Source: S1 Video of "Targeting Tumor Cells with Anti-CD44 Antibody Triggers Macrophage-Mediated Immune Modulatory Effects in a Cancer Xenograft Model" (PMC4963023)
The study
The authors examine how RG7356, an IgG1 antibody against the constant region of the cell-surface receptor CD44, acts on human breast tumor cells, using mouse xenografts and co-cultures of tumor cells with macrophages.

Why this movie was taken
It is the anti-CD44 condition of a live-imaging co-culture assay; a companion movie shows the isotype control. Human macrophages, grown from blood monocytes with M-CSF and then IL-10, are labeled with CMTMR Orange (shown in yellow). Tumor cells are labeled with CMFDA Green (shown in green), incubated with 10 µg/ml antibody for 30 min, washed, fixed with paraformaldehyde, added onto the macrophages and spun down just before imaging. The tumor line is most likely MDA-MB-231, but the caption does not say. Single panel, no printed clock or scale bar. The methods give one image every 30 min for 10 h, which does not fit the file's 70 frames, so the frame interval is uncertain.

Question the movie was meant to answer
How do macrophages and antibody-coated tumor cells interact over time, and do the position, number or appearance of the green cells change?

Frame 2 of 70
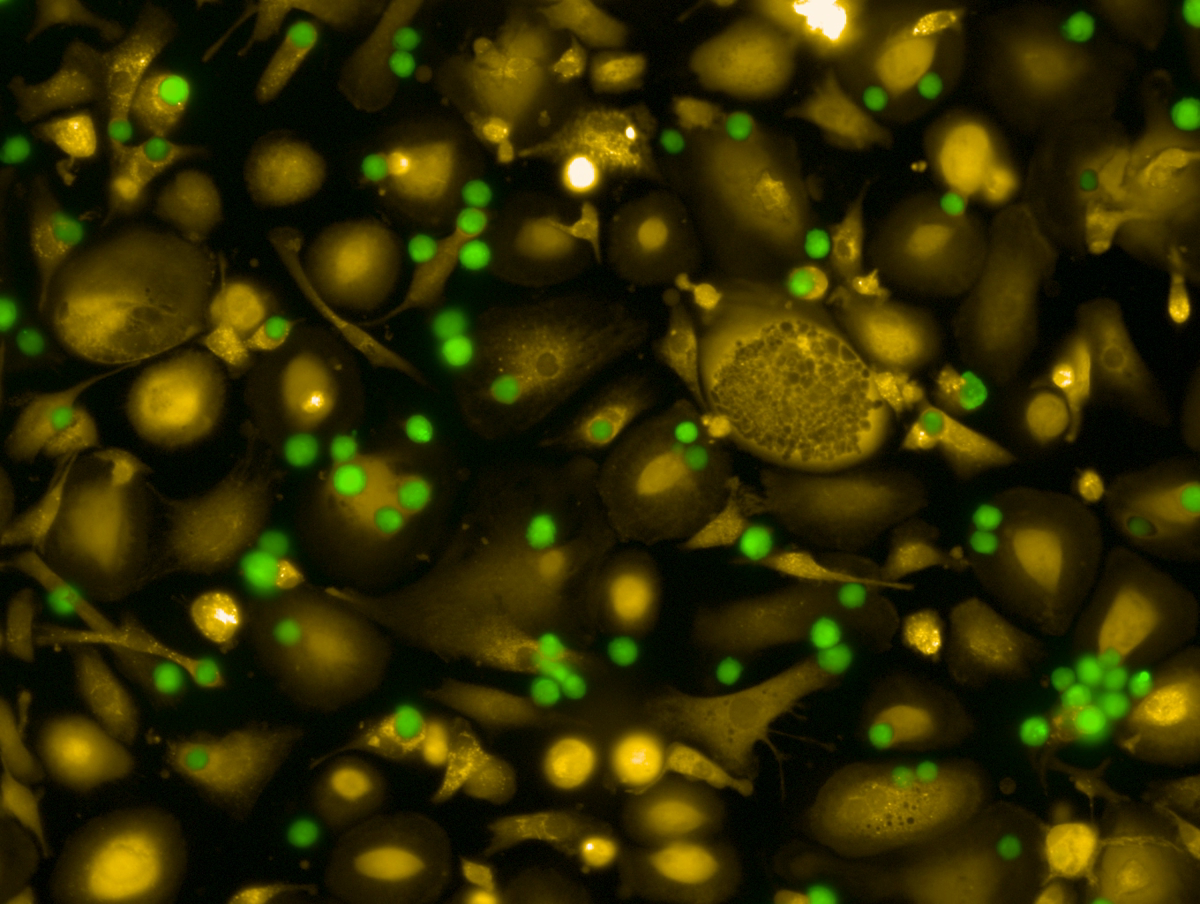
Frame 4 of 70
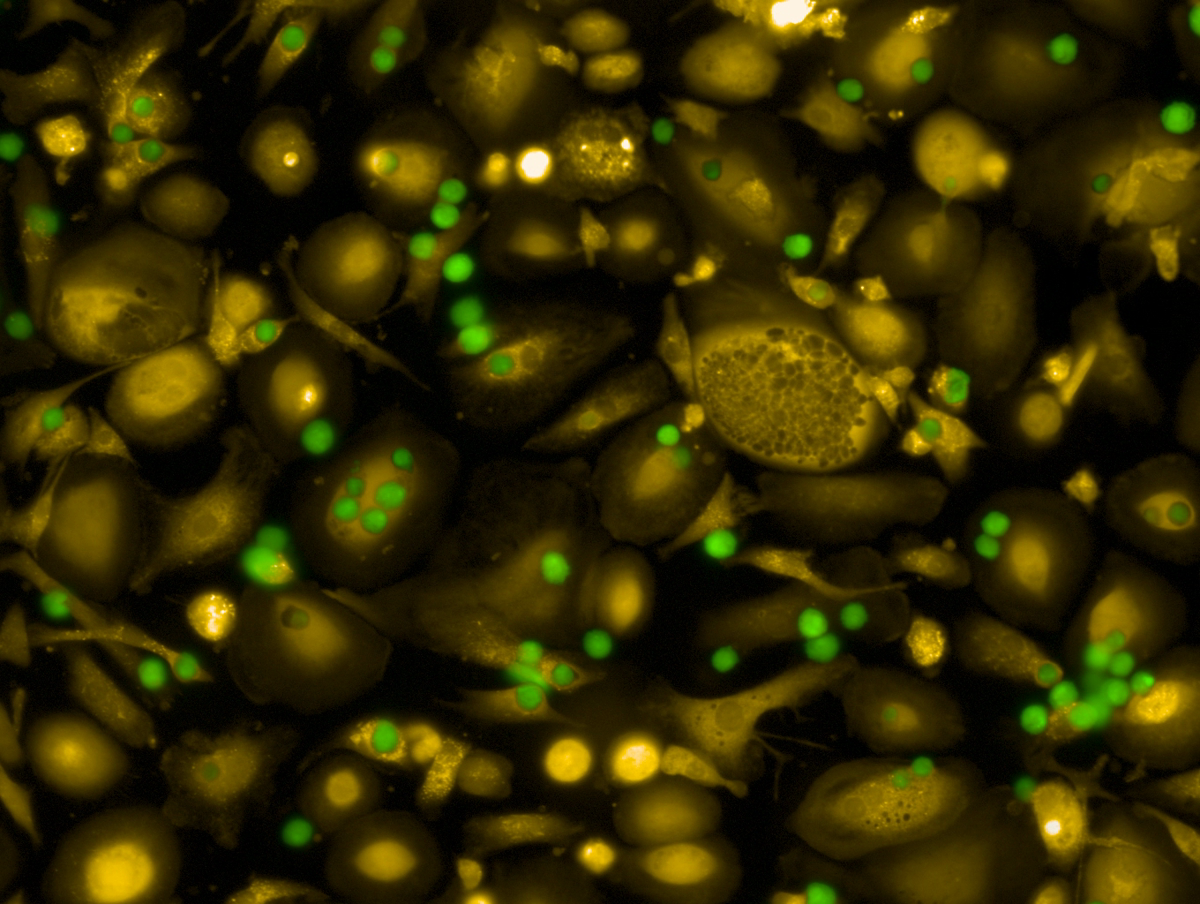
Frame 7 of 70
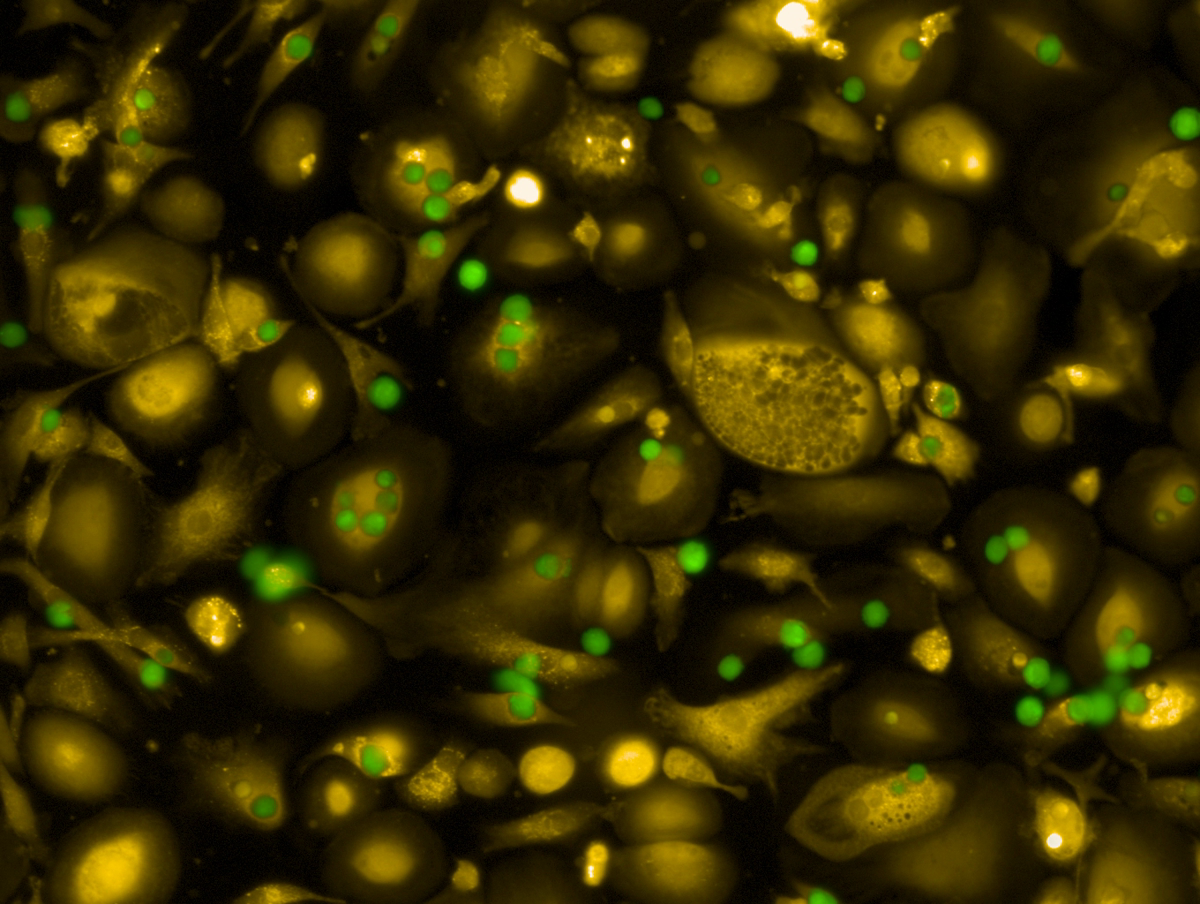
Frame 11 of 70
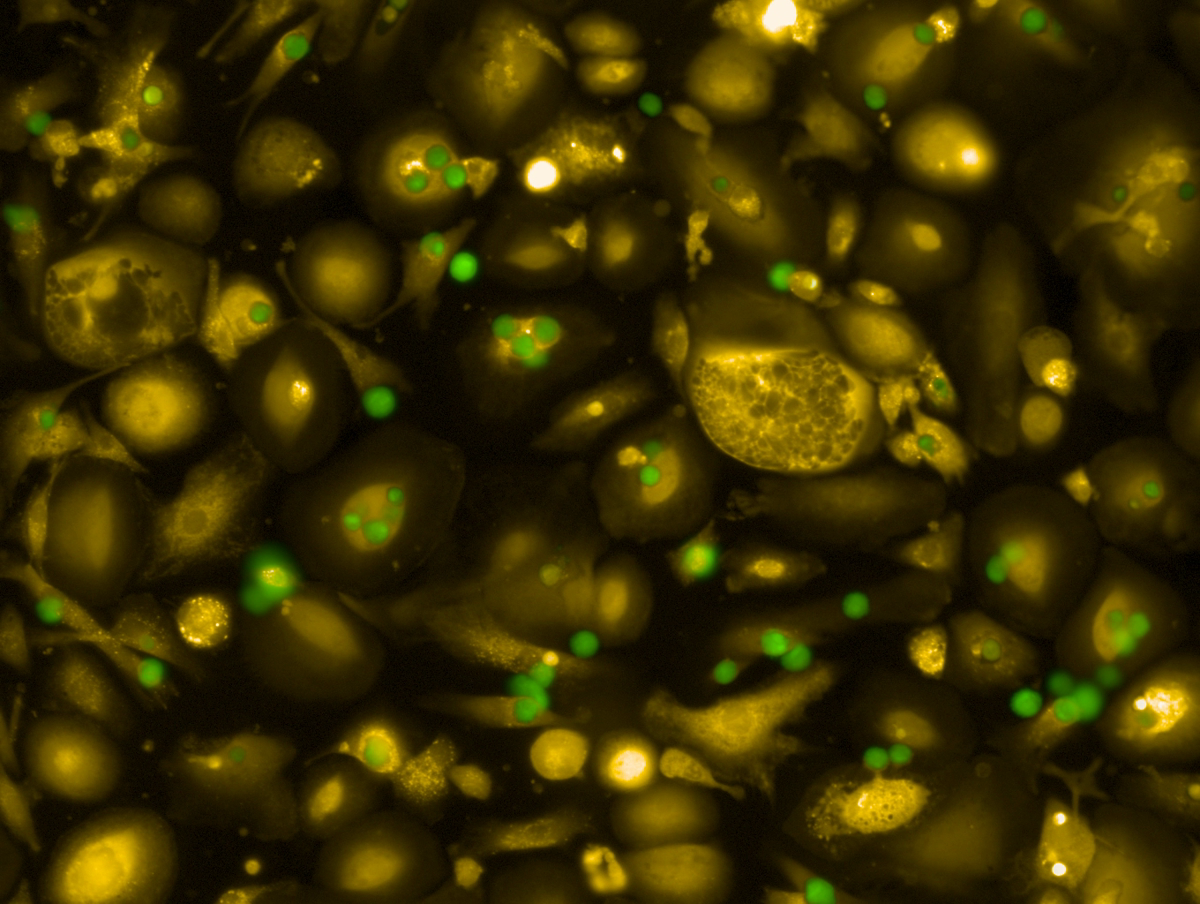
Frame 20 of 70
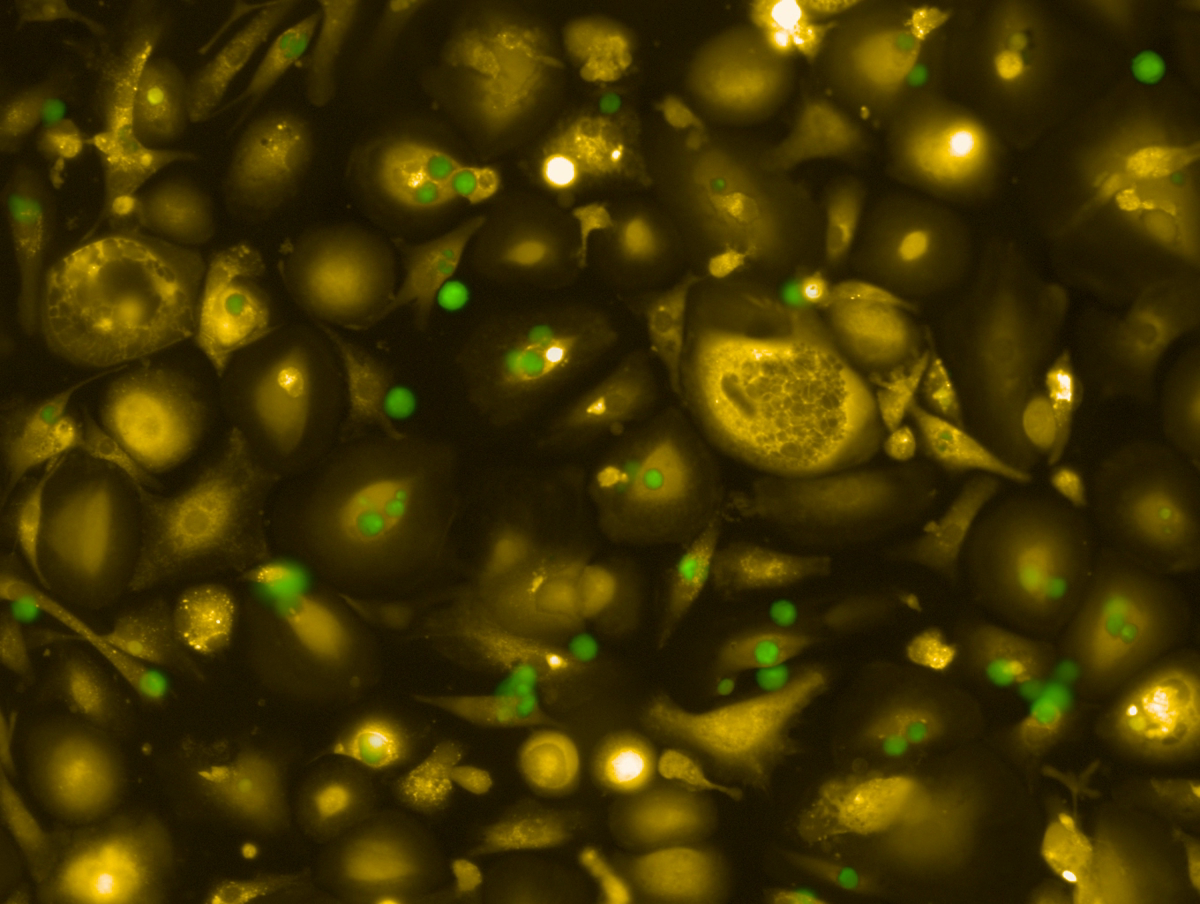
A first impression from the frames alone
A host's collapse is followed by return of target brightness, then a second macrophage takes the prey. A dim target associated with a macrophage regains full brightness within about two frames of the host's collapse, and a neighbor then draws both targets in. If the target had been inside, this is a natural pH-release experiment: dimming would be reversible quenching, and opsonin would have survived the first phagosome well enough to support a second capture. That would mean early CMFDA loss overstates killing or digestion in this assay. The recovery and recapture are in the frames. The phagosomal origin is inference, since the target might only have lain behind the cell body.

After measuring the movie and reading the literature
Prey "dimming and recovery" is mostly display effect
Two antibody-coated tumor cells do pass from a collapsing macrophage to its neighbor, but the apparent fading and recovery of one of them comes mostly from how the movie overlays green on bright yellow, so it is not evidence of acid quenching or its reversal.

No raw channels, z-stack, pH dye or rupture dye exist for this movie, so whether the target was enclosed, and any pH change, cannot be tested. What can be tested goes against the claim of recovered brightness.

Seen, once: in the lower right of the anti-CD44 movie a large vacuolated macrophage contracts, brightens and sheds debris around frames 8-13. Two tumor cells that had been in or on its upper side are left at its margin, briefly tethered by a yellow strand, and then go to the macrophage above, where they stay to the end. Stage drift is small, so the movement is real. Death of the first host and engulfment by the second are inferred.

One of these two targets seems to dim in the first host and recover on release. Subtracting yellow from green supports that: its disk shrinks from 9.8 to 4.1 px radius and returns to 10.6. But the subtraction assumes that the dyes were added in the exported picture. Fine yellow texture carries green with slope 0.80-0.87 in the host, yet -0.07 to 0.33 inside this target in 8 of 8 frames. A full-size unchanged target under a stronger-wins or weighted overlay predicts most of the apparent loss; addition fails badly.

The displayed green core stays at 129-136 in frames 1-8 and 136-137 in frames 10-12, with one lower value, 124, at frame 9, while host red around it goes from 66 to 152. Other targets agree: in 23 of 23 tracks where surrounding yellow rose strongly, green core stayed within 15%, and 13 of 23 looked more than 10% smaller, in both the anti-CD44 and the isotype movie. Tracks that fade away are lost, so this count is biased toward conserved targets. The measure is not blind: another prey falls from 176 to 107.

Against this reading: no overlay rule fits every frame, strict winner-take-all predicts too little green, green core is higher over the brightest hosts in the main movie, and the step-by-step link to host brightness is weak there (rho -0.21). Modest dimming or compaction remains possible.

The paper's text, Fig 5 and supplement do not describe the event. Passing of cargo after macrophage death is known for M. tuberculosis, and between living cells for Cryptococcus and retinal glia. What is left is one hand-over of inert opsonized cells. Nothing here shows that CMFDA counts overstate killing. Apparent size or brightness of targets over macrophages in these two videos should not be measured from the overlay.

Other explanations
(A) Reversible pH quenching in a phagosome, relieved at rupture (about 4%). For: return coincides with collapse. Against: core green of L is flat; loss is of apparent area; R shows no comparable change. No pH or rupture reporter exists, so this cannot be tested directly.
(B) Reversible compaction of the target in a phagosome (about 6%). For: the red hole shrinks with the green disk, and a neighboring prey really loses green. Against: the target is PFA-fixed and would re-expand from 4.1 to 10.6 px radius in two frames; an unchanged target is predicted to look about as reduced.
(C) Focus or z change alone (about 5%). For: single plane. Against: R next to it keeps edge width 1.3-1.4 px in frames 7-10.
Inside or outside, separately: L had host yellow on all sides in projection in frames 5-8 and granules over it in frame 1: full engulfment, a deep cup or lying under the cell all fit. R stayed at the host edge, partly bare.
Stage drift and bleaching are excluded as causes.

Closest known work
Nearest opened: PMC5319838. Human macrophages die after taking up M. tuberculosis clumps and other macrophages internalize the dead infected cells. Same: cargo reaches a new macrophage after host death. Differs: live bacteria taken with the corpse, not fixed tumor cells released from it.
PMC10820749 (opened): Müller glia enwrap dying cells that microglia then take, with donor material carried along, and lateral passing to neighbors. Same: tethered hand-over. Differs: living donor, no antibody.
PMC9302974 (opened): Cryptococcus transfer by non-lytic exocytosis then phagocytosis, needing live yeast.
PMC6571464 (abstract only): macrophages eating dead macrophages pass on accumulated substances.
PMC12716991 (abstract only): trogocytosis against phagocytosis of antibody-opsonized cells.
Left as new: one event in which inert, fixed, opsonized tumor cells change macrophage after the first collapses. The brightness recovery leaves nothing new.

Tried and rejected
Unmixing green by subtracting the yellow look-up line gave a dramatic shrink and recovery, but assumes additive overlay, which checks contradict. Tested addition, screen, maximum, winner-take-all, weighted means and rescaled sum: addition and screen fail, none is exact. A first area-to-ring correlation (-0.39 main, -0.40 isotype) used a ring that depends on measured radius; replaced by a fixed ring in a check (-0.21, -0.46). The test with free targets under rising haze rejects simple addition but also allows partial displacement of haze by the target, so it is not used as proof. Regrowth hits (12 main, 66 isotype): 19 viewed, many were saturated yellow cells or several targets crossing, none a collapse with release. A reference fit at the image edge failed.

